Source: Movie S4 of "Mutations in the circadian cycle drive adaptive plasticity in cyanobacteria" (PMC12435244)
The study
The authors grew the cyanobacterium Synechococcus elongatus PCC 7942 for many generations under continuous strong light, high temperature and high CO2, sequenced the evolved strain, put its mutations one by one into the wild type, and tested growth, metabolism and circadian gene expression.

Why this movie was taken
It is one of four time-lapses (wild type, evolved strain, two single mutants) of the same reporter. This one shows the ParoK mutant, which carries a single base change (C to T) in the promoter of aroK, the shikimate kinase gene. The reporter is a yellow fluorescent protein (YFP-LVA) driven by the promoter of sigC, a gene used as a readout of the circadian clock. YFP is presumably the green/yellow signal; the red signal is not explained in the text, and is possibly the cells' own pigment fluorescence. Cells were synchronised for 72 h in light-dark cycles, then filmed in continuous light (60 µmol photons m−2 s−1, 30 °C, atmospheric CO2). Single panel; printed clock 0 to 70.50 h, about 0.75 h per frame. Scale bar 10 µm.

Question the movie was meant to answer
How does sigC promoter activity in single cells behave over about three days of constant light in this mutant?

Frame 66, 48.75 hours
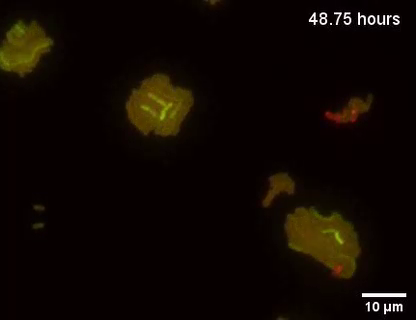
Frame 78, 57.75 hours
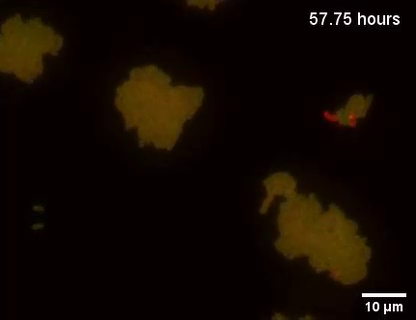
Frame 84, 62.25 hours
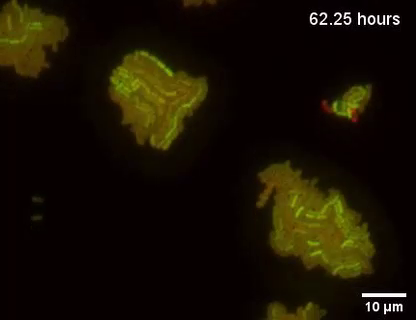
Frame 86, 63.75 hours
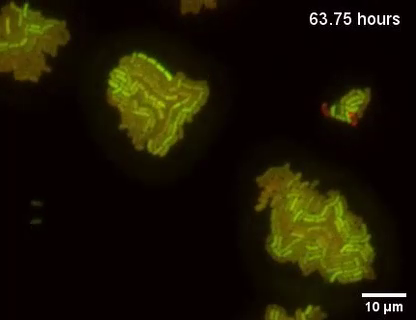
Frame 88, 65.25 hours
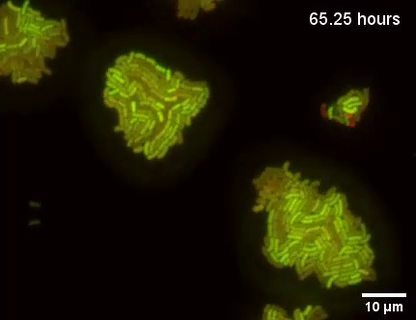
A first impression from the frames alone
The central colony's core may be late in two successive cycles, suggesting heritable clock phase. Frames: in the second pulse the outer curved files light first, while a branched set of inner files stays bright to about 51.75 h. In the third pulse the upper-edge file lights first and goes off by about 66.75 h, while core rods are among those still bright at 69 to 70.5 h. Inference: if the late core rods descend from the late inner files, a delay of several hours passed through about one division or more, so phase is inherited and not redrawn each cycle. Ancestry cannot be read from the sheets because the colony grows and rotates.

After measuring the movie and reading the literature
Late-glowing cell files may stay late next day
In a wild-type cyanobacterial colony, the four cell files that lit a daily clock reporter latest lagged again a day later, which fits the published fact that daughter cells inherit clock time; in the mutant colony this observation came from, the film ends before that can be seen.

Two things the claim needs could not be had. Cells are not resolved between about 55 and 59 h, so ancestry is inferred from place in the growing sheet; and the film ends before the latest file could reach its next maximum. With that said, here is what the pixels show.

Synechococcus cells keep a daily clock, and here a yellow reporter driven by the sigC promoter lights once per cycle. In the central mutant colony a Y-shaped inner file stayed bright to about 52 h, roughly 8 h after the colony's main maximum, and in the next pulse an edge file lit first and faded first. The first reader guessed that the late files became the core rods still bright at the end. Tracking says otherwise: carried forward with growth, the Y lands on a dim zone between those rods, dimmer than any of 2,000 random placements at 65 and 67 h and stable under three texture-using settings. It may be late, with a maximum due near 75 h, or merely weak. Of three late files in two mutant colonies, one was clearly dim, one marginally, and one not at all; none was seen to relight significantly.

The better evidence is in wild type, where all 15 tracked patches of one colony were counted. The four late ones all lagged at 63.75 h and were brighter than average at 70.5 h; two of the other 11 did so. Brightness in the late second pulse ranks with the later rise at 0.90. So the pattern is no peculiarity of the mutant. Whole-colony maps agree modestly: 0.34, 0.31 and 0.21, each better than at least 95% of rotated maps. But another measure found nothing in the mutant colonies, and half-rise time found nothing in any. The two arrhythmic strains cannot be tested.

The source paper shows single-cell traces (Fig. 4) and, for this mutant, six trajectories with their spectra (Fig. S9), without kinship, and the passages read do not discuss it. Inheritance itself is established: a 2025 study of this species reports accurate phase inheritance at division, and an Anabaena paper says the same of Synechococcus, citing 2004 and 2007 work. I judge inherited clock phase the likely cause, about 65%, with shared local conditions the main rival. What is left is small: why sigC timing spreads by hours when the clock is reported as precise. This reporter alone cannot say whether that lies in the clock or its output.

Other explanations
1. Fixed local environment (crowding, light, nutrients, layering) makes the same place late or dim twice; about 17%. For: place and kinship are confounded; the needed test, equal distance with lower kinship, could not be run without ancestry. Against: rods between the Y's arms light early; pulse-3 time is almost unrelated to edge distance in the central colony (rho -0.06); depth-matched placements did not reproduce the dim Y.

2. Registration coincidence or a shape picked after looking; about 14%. For: the Y is one object; ignoring internal texture moved the track 6.9 px and shrank the deficit (1.042 against 1.137 at 66.75 h); the other measures fail in both ParoK colonies. Against: three texture-using settings agree within 1.3 px; wild type repeats it.

3. Weaker third pulse rather than a later one; about 4% overall but NOT excluded for the Y or the lower-right file, which were dim and never seen to relight. The Y's signal falls with the colony after 66.75 h, though bleed-through from neighbours could do that.

4. Focus, saturation or splice artefact: unlikely; comparisons are local and within one frame.

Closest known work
Nearest: PMC12000584 (opened, passages): S. elongatus PCC 7942, PkaiBC-YFP-LVA in a mother machine; shows precise clock phase inheritance at division and says earlier work found division does not affect it. Same: inherited phase, same species. Differs: kaiBC not sigC, no ParoK, channels not crowded colonies.

PMC8064755 (opened, passages): says that in Synechococcus 'clock phase is faithfully inherited by any two daughters' (citing Mihalcescu 2004) and cites Amdaoud 2007 for inheritance in unicellular Synechococcus; those originals were not opened. Differs: its own data are Anabaena filaments with coupling.

PMC6070526 (opened, passages): wild-type timing error under 5% per cycle; microcolonies desynchronise at low Kai copy number.

PMC5199125 (opened, passages): single-cell psbAI and sigC lineages with desynchronisation; no inheritance of sigC timing in the passages read.

PMC6275512: seen in search, not opened.

Left as new: only that the pattern is visible with a sigC reporter in agar-pad colonies, and the wide sigC spread.

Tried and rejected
First optical-flow run gave noisy tracks, discarded. A second printed nothing, repeated with fewer iterations. Scaling the Y with colony size alone missed the dim zone by 5.7 px at frame 90, though the ratio there was still low (1.068). Half-rise time showed no link in any colony; late-minus-early brightness showed none in ParoK. The dash came out against. The second lower-right object was barely bright to begin with (z 0.1-0.2) and uninformative. The wild-type part of a check crashed at the crop edge; a check's printout was cut and had let me count only three late files, so all 15 were recounted in a check (4 late; z values shift by about 0.1-0.3 between random draws). Not done: cell lineages, the kinship control, the top-left colony (leaves the field).

